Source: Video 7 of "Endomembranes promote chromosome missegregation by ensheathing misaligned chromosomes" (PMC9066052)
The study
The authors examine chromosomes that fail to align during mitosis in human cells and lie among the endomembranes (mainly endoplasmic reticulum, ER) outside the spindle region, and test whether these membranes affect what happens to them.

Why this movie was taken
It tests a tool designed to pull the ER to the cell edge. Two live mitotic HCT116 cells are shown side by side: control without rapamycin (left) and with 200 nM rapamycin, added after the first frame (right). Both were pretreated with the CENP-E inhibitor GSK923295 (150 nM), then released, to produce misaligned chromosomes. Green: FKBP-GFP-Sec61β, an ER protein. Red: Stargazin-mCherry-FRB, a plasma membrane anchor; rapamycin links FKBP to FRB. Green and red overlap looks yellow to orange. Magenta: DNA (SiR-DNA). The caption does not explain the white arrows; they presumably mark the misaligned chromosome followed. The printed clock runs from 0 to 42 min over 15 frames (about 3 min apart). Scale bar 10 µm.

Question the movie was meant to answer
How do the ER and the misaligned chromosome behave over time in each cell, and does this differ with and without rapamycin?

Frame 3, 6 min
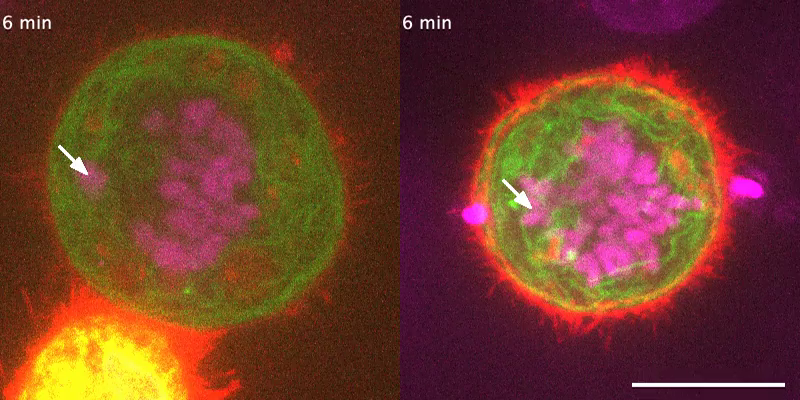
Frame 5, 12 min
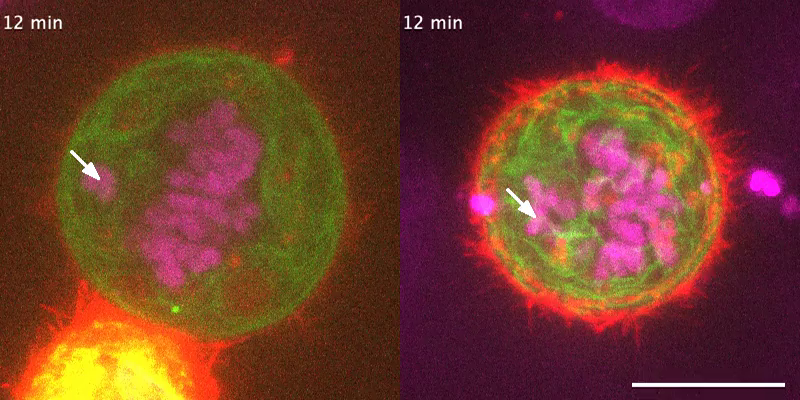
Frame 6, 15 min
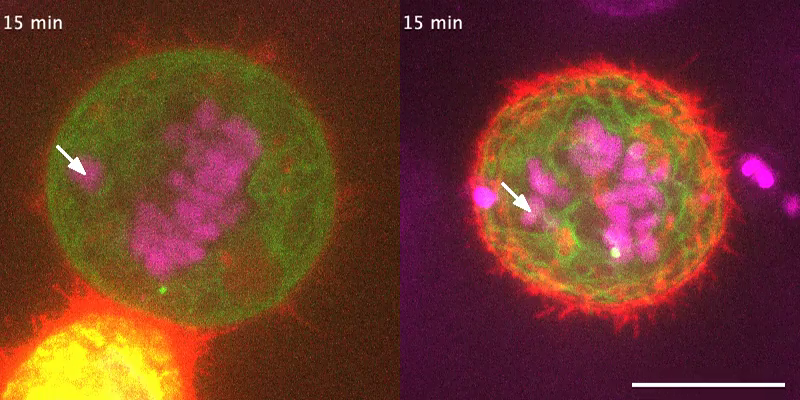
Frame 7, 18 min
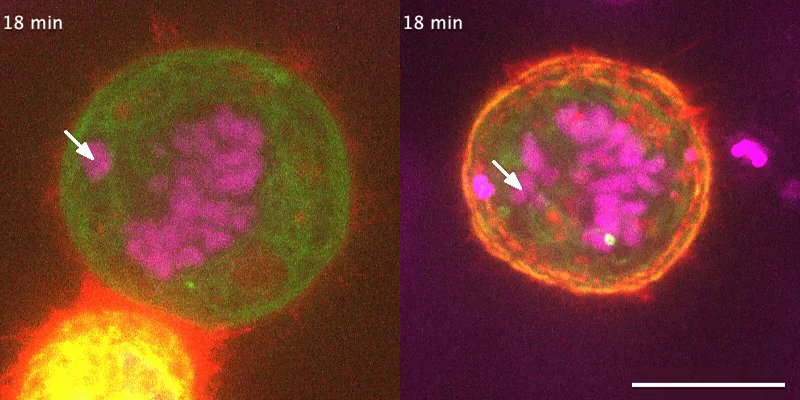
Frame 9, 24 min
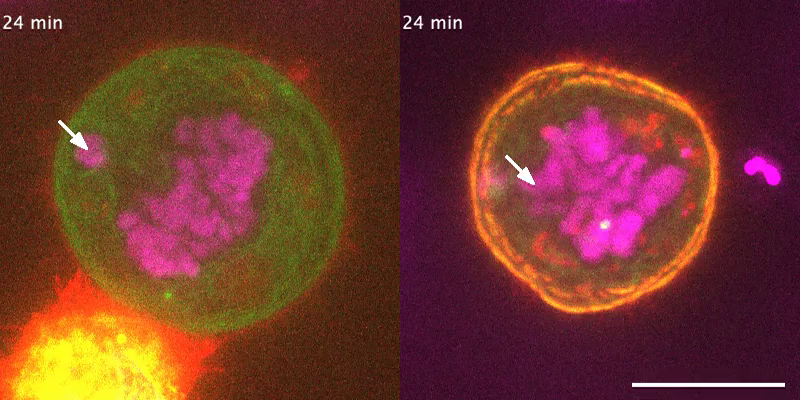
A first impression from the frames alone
ER docks at the cortex in a sudden step after about 15 min with no net outward shift. Seen: Sec61β still fills the cytoplasm as strands at 15 min, thinned only modestly. By 18 min it forms an almost continuous rim that follows Stargazin, and the rim is smoother by 21 min. Known: FKBP-FRB linkage often appears within minutes once rapamycin is inside the cell, and ER sheets in mitosis are interconnected. Inference: a long lag followed by a step suggests a threshold, such as cooperative zippering from a few contacts or release of ER from another attachment. Slow drug arrival is the plain alternative. If the step is cooperative, the timing would say something about how mitotic ER is held in place.

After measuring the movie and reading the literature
Cell's inner membrane network moves outward late, quickly
In the one drug-treated dividing cell shown, the endoplasmic reticulum stays in place for about 15 minutes and then moves to the cell edge within one or two 3-minute frames, a delayed rapid clearance that the source paper already describes and times in many cells, while why it waits remains untested.

The cause of the wait cannot be decided from this movie: drug arrival was not recorded, frames are 3 minutes apart, and there is one treated cell.

What is seen is clear. A drug is used to fasten the endoplasmic reticulum (ER) of a dividing cell to its plasma membrane. In 1 of 1 treated cells the share of ER signal in the outer 1.3 µm stays at 0.15-0.18 until 15 min, then reaches 0.26 at 18 min and 0.30 at 21 min and levels off. The step holds for four rim widths. Fine detail along the rim shows no match between ER and plasma membrane until 15 min, then correlates 0.44 at 18 min and 0.66 at 21 min, against at most 0.14 when one channel is rotated. Docked sectors go from 2 to 23 of 24 in one frame. In 0 of 1 control cells does this happen. A first-order rise from drug addition fits badly; a sigmoid and a delayed exponential fit about equally well. 'No net outward shift' is true of the lag only.

Some measurements qualify this. The lag is not silent: total ER signal falls 10% from 12 to 15 min, and a further 23% in the step. The field shifts by about 1 µm then, and debris looks sharper afterwards, which suggests a modest focus change. Cell radius and chromosome sharpness do not jump. Focus may contribute to the intensity loss, not to the lasting match of the two membranes.

Cooperative capture of a linked network is a fair idea (about 45%), supported indirectly by rerouting within seconds at the same dose in another preparation. Late drug arrival (about 35%) gives the same curve. Release from another attachment was not tested.

The source paper already holds the finding. It describes 'a rapid decrease in ER volume, but the onset was variable', times it in three dimensions (n = 35-37, median 15 min, IQR 12-24, Fig. 6 B), and suggests 'cooperativity of relocalization'. This cell appears in Fig. 7 A. No other movie uses rapamycin, so repetition rests on the paper's counts.

A side observation is not in the text passages searched: the treated cell's surface spikes vanish as the ER docks (1706 to 245 to 88 px) while the control's persist. Sectors show no link, focus is not excluded, and it is one cell.

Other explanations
1. Late arrival or mixing of rapamycin, then ordinary fast linking: about 35%. For: delayed exponential with tau 2-3 min fits equally well; the addition method is not detailed. Against: seconds-scale rerouting at the same dose, but in another preparation. Not tested in this cell.
2. Release of ER from another attachment: about 15%. Nothing in the movie marks it, and it was not tested.
3. Focus or field change making the step: below 5% for the docking. For: field shift, 23% GFP loss, sharper debris from 18 min. Against: rim detail matches between channels far above the rotated null for 24 min, cell radius and chromosome sharpness do not jump, all-round rim. It may account for part of the intensity drop.
4. Reporter pulled out without ER: unlikely, from the paper's KDEL, calnexin and SBF-SEM data (Fig. 6 C-D), not from this movie.

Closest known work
Nearest: PMC9066052 (source, opened): same lag, same rapid step, same cooperativity idea. Left as new: only the single-cell time course measured here, which illustrates the reported result.
PMC7039206 (passages opened): same dimeriser and dose, TPD54 to mitochondria, tau 38 s; different cargo and anchor, no long lag.
PMC13523554 (passages opened): rapamycin and abscisic-acid ER-plasma membrane contacts in cultured cells, single-exponential, dose-dependent half-time, nucleation proposed; not mitotic, and no lag-then-step in the passages read.
PMC10336565 (queried): no match for rapamycin or clearance. PMC8995094 (abstract only): tethers lengthen cortical ER; no induction time course in the abstract.

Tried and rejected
Saturation: rejected, under 0.5% of green pixels in the treated cell. First control mask caught the bright neighbour in many frames; discarded and redone. Choice of rim width: step holds at 10-30 px. Raw channel correlation as proof of matching: overstated, since rotated nulls reach 0.61-0.82 after docking; replaced by azimuthal detail. First-order accumulation from t=0: poor fit; sigmoid against delayed exponential: undecided. Spreading front: not resolved. Local link of docking to protrusion loss: not found at 18 min; the 21 min value is not used because residual protrusion signal was at baseline. 'No net outward shift' for the whole movie: rejected.

